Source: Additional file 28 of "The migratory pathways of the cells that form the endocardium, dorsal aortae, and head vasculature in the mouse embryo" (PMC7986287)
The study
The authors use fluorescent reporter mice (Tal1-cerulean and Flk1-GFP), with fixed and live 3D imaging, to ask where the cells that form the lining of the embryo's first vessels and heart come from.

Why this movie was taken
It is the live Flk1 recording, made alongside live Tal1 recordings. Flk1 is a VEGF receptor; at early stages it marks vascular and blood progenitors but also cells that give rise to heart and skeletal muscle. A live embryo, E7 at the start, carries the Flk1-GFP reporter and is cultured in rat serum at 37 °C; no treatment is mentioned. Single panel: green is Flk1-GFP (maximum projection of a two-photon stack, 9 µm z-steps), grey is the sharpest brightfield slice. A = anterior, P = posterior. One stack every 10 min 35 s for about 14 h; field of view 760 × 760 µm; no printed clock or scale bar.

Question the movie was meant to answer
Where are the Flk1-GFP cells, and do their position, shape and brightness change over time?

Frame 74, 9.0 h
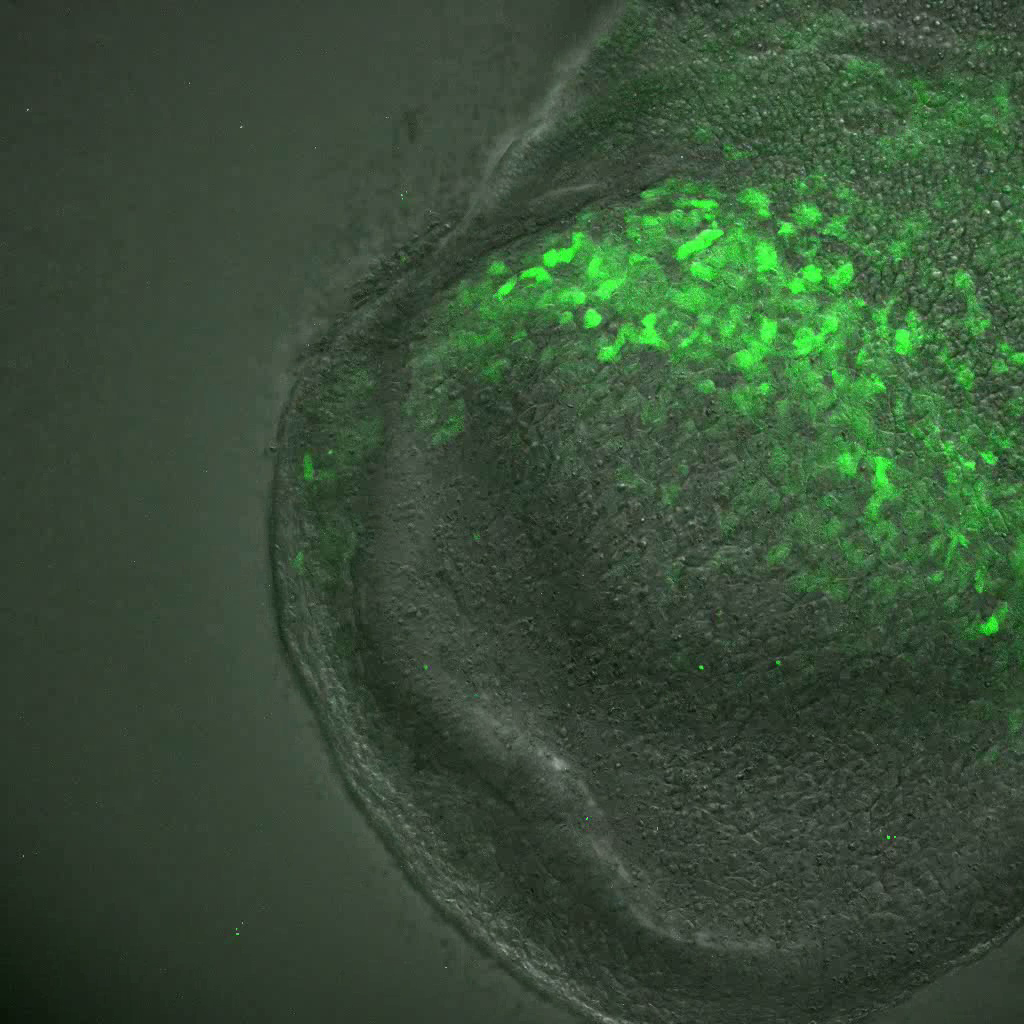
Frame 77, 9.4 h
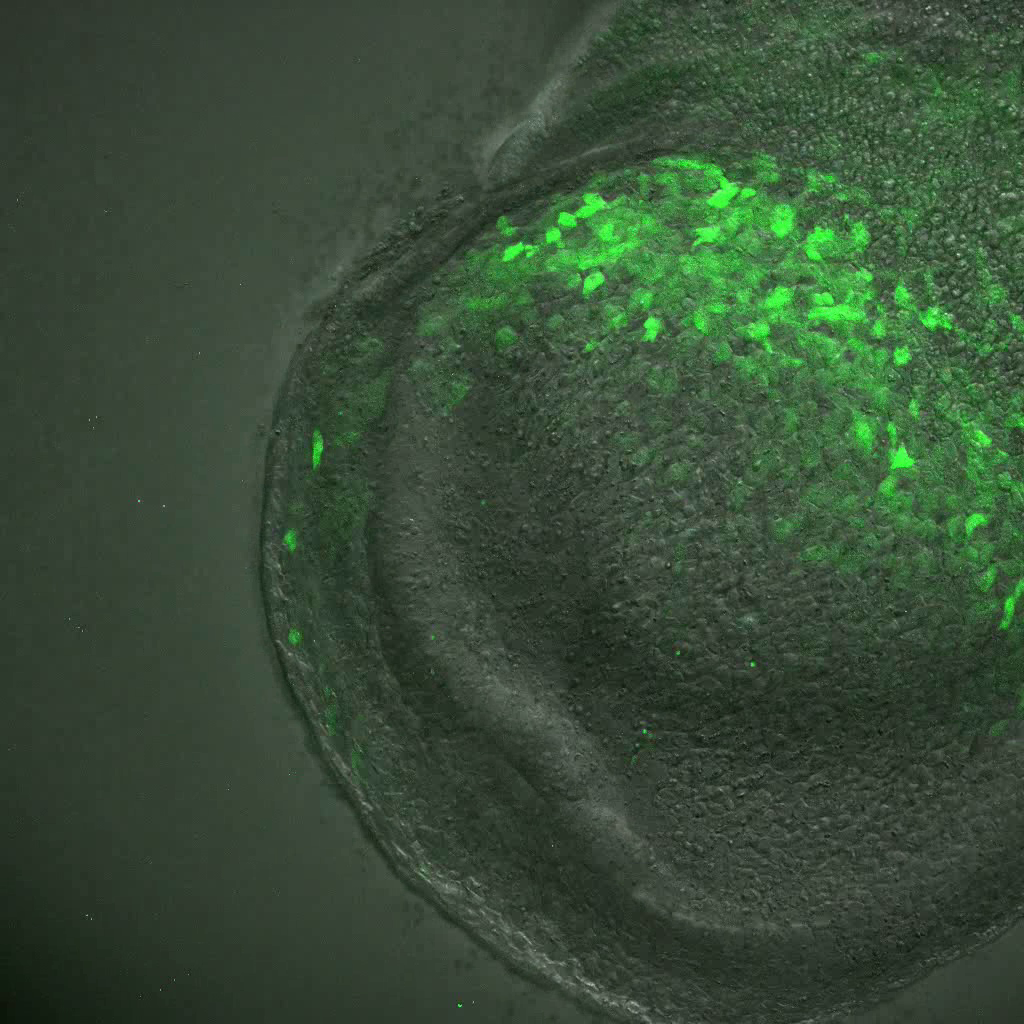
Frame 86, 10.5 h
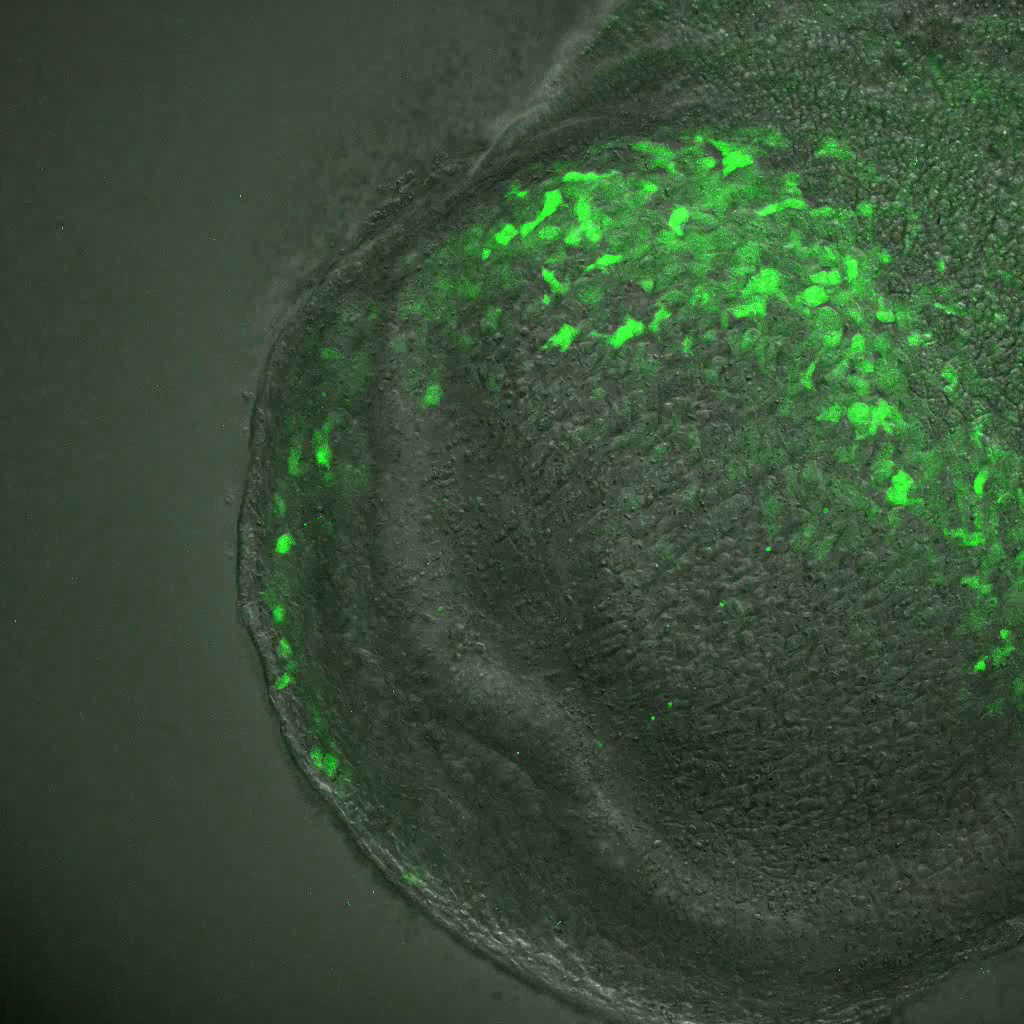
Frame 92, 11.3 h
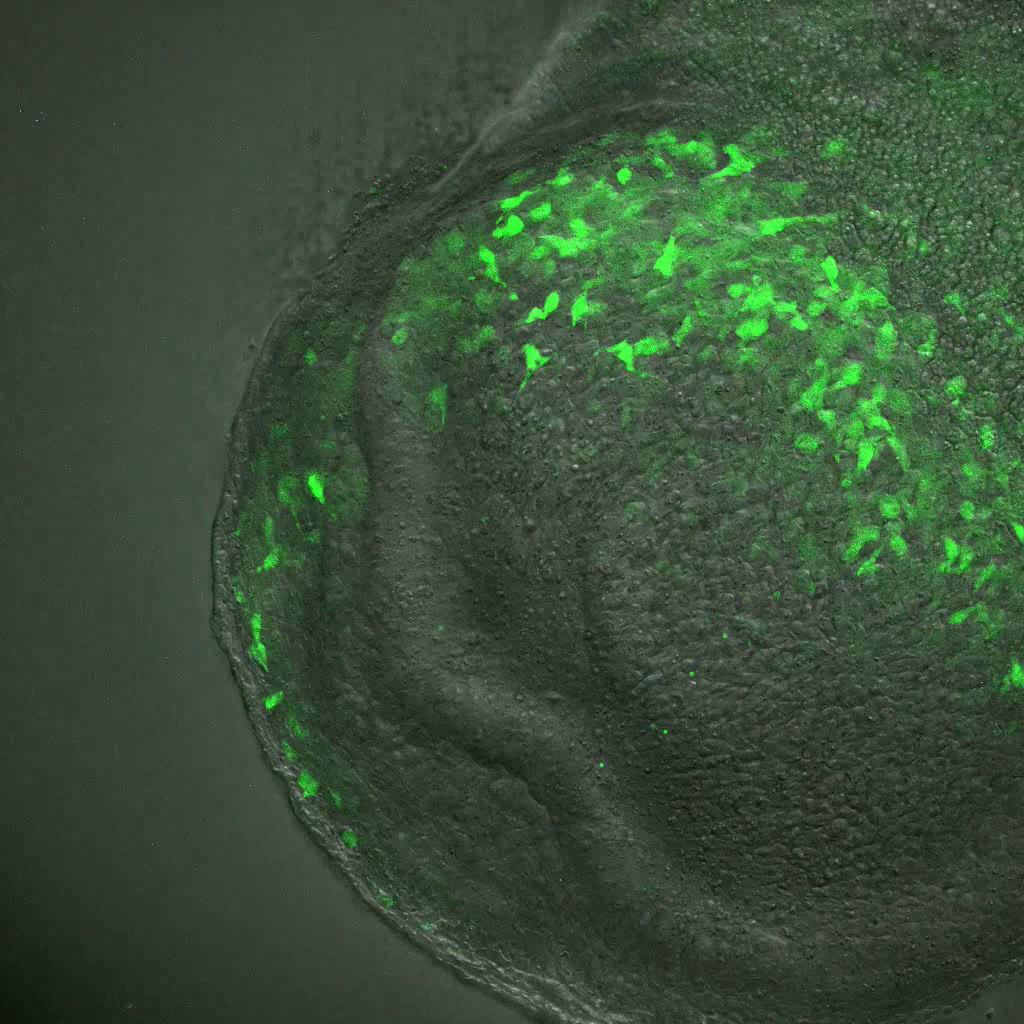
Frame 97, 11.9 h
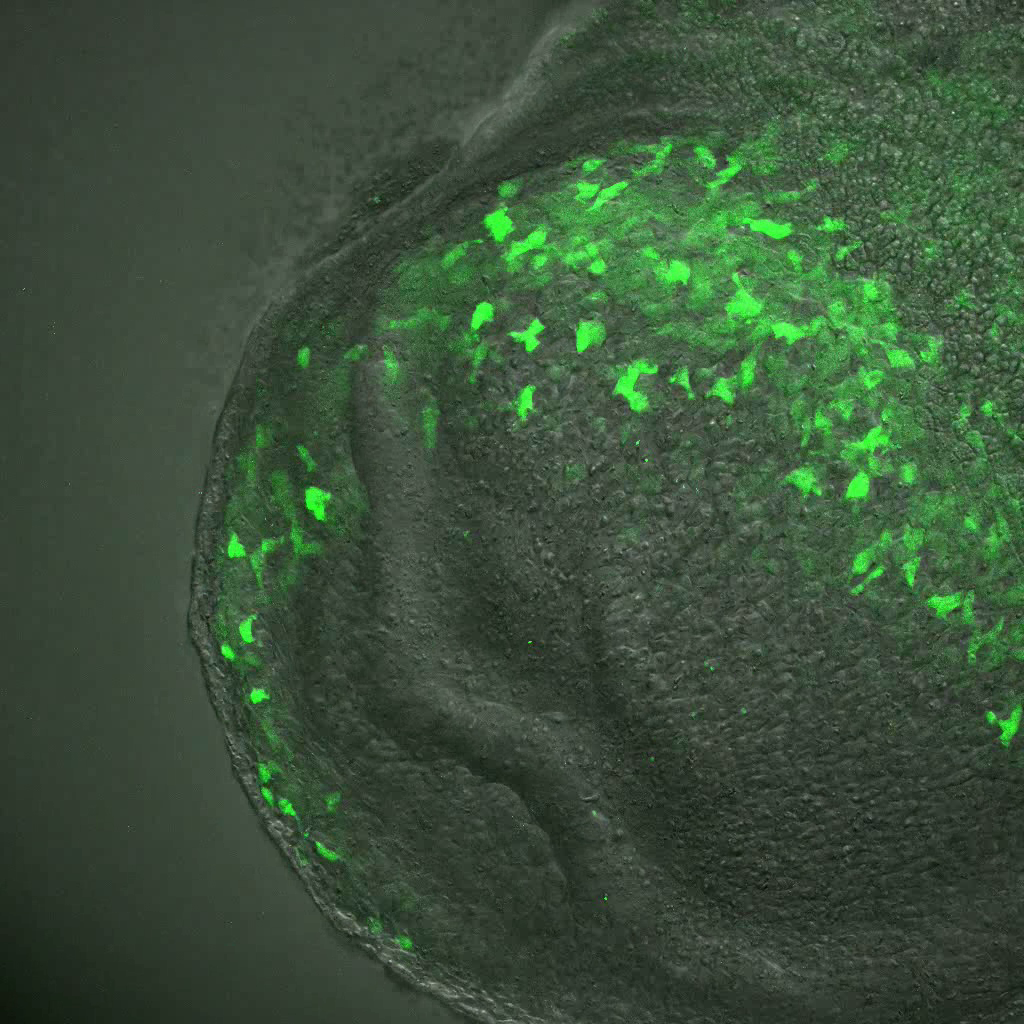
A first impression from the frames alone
Flk1 reporter gain appears to spread proximal-to-distal along the anterior wall faster than cells move. Seen: the first distinct positive wall cell is proximal (about 8.8-9.0 h). Progressively more distal cells become resolvable, at roughly 9.4, 9.9, 10.3 and 11.5 h, while cells already visible hardly slide along the wall. By my rough reading of the contact sheets, the distal limit of distinct cells moves on the order of 200 µm in about 2 h, more than the net travel usually reported for mouse mesoderm. Inference: resident precursors may raise Flk1 in sequence, as a relayed or graded signal could produce, rather than arriving as a migrating file. Faint streaks already lined the wall at 9.3-9.4 h, which favours brightening in place but also means the wave could be a detection-threshold effect.

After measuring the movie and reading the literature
Flk1 cells light up along the anterior wall
In one live mouse embryo, cells along the front wall became brightly Flk1-positive first near the top and last near the tip, sooner than cells sliding down the wall could explain, but the long middle stretch lit up over about an hour and a half in no clear order, so a travelling wave is not shown.

What could not be tested comes first. The movie is a projection of one embryo, no other live Flk1 movie exists in the set, and there is no constant label. Whether the bright cells came from the side, in depth, is open.

The anterior wall is almost dark by about 5 h. From about 8 h, single Flk1-GFP cells appear just under the outer surface, and by 11.5 h they line the visible wall. The first reader proposed a gain spreading from proximal to distal faster than cells move.

The first cells do follow that order. All 4 tracks starting before 9.0 h are proximal (above 410 µm), and all 7 starting at 9.2-9.7 h lie beyond 450 µm. Binned onset rises with position at every threshold and after plateau scaling. The distal limit moves about 220 µm between 9.0 and 9.7 h, while cells slide about 4 µm/h (33 tracks). Published mesoderm nets about 43 µm in 2.5 h. A file creeping down the wall is a poor account, within the limits of tracks whose links were capped at 21 µm per step.

A wave is not shown. 19 of the next 22 tracks appear at or above 600 µm, filling in behind the front. In fine bins the middle 200 µm has no order (rho near 0); at thresholds 30-50 it lights up between 9.0 and 10.6 h. Bins beyond 600 µm follow at 10.1-12.5 h, though one dim cell is there at 9.5 h.

Do residents brighten or do cells arrive? Of 32 tracks, 25 start dim and 21 of those brighten, in about 0.9 h, without change in spot size. A faint Flk1 strip lined part of this wall in the first two hours and faded. Against this, 7 of 32 are bright when first seen, earlier signal at the same spot is near baseline 85 min before, and the strip is not linked to the later cells. Cells crossing from the sides along an oblique front could make the same sweep; the Tal1 tracks and fixed Flk1 embryo show such geometry. Partial exposure by wall movement also remains possible. I put in-place gain at 0.48 and lateral arrival at 0.33.

The paper says migrating cells raise Flk1 while others lower it, and shows the bright wall in Fig. 4C2 without giving an order. What is new is place and timing in one embryo. The authors' raw stacks, followed in depth, would decide; relay or gradient is untested.

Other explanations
1. Lateral arrival, oblique front (about 0.33). Cells come from the sides, including the unseen far side, towards the midline and reach the silhouette at different times; the sweep along the edge can then outrun any cell. For: Tal1 tracks converge crosswise on the aorta line; fixed E7.5 Flk1 shows an inverted-V inner boundary; the authors read this movie as migration to the midline; cells first appear near the silhouette (median 18 µm inside the edge); 7 of 32 are bright when first detected. Against: 21 of 25 dim cells brighten while tracked, with unchanged spot size. Not excluded.
2. Rolling, depth or focus exposing the wall in sequence (about 0.12). For: the wall widens at about 8-9 h, seemingly proximal first (by eye), just before onset; the embryo shifts at 7.8-8.8 h; the proximal GFP field moves about 29 µm left between 8.5 and 12.7 h; one label only. Against: mid and right near-face texture stays within about 15 µm in x over that time, but that estimate zeroes any step above 25 px, so a jump could be missed; empty bins stay near 17 while neighbours rise.
3. Detection threshold alone (about 0.05). Order survives plateau scaling; the exact speed depends on threshold.
4. File sliding distally along the wall (about 0.02): contradicted by the tracks kept; published net mesoderm travel is about 43 µm in 2.5 h.

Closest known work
Nearest, opened: PMC7986287 (source). Same movie and same rise of Flk1 in prospective endothelial cells; it attributes this to migrating cells. What is left as new: only the place (anterior wall), the early-proximal and late-distal timing and the slow sliding there.
PMC6450669 (opened, passages): embryonic mesoderm net about 43 µm in about 2.5 h, 0.67 µm/min; speed limit only.
PMC3704669 (opened, passages): mesoderm 1.17 µm/min, path about 3 times net; same use.
PMC12170898 (opened, passages): tracks anterior mesoderm; endocardial and endothelial-like cells speed up and change shape, some already in position; no Flk1 onset map. It cites a Sendra et al. 2024 preprint that one search did not return; not read.
PMC3501484 (abstract only): Flk1 lies upstream of Etv2 in the mouse; no spatial order.
PMC4468421 (abstract only): zebrafish angioblasts migrate to the midline; relates to rival 1.

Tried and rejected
Kymograph against arc length from the leftmost point: mostly flat lines, but its origin jitters, so image y was used. Brightfield inside the edge as a measure of wall opening: edge finding jumped, so widening is read by eye only. Early-strip brightness by row: noisy for the same reason; the fade rests on maps and frames. A single front speed: rejected after fine binning removed the order in mid-wall. Tracks after about 12.6 h: not trusted, position jump and crowding. Parts of the source text were read before the measurements were finished.

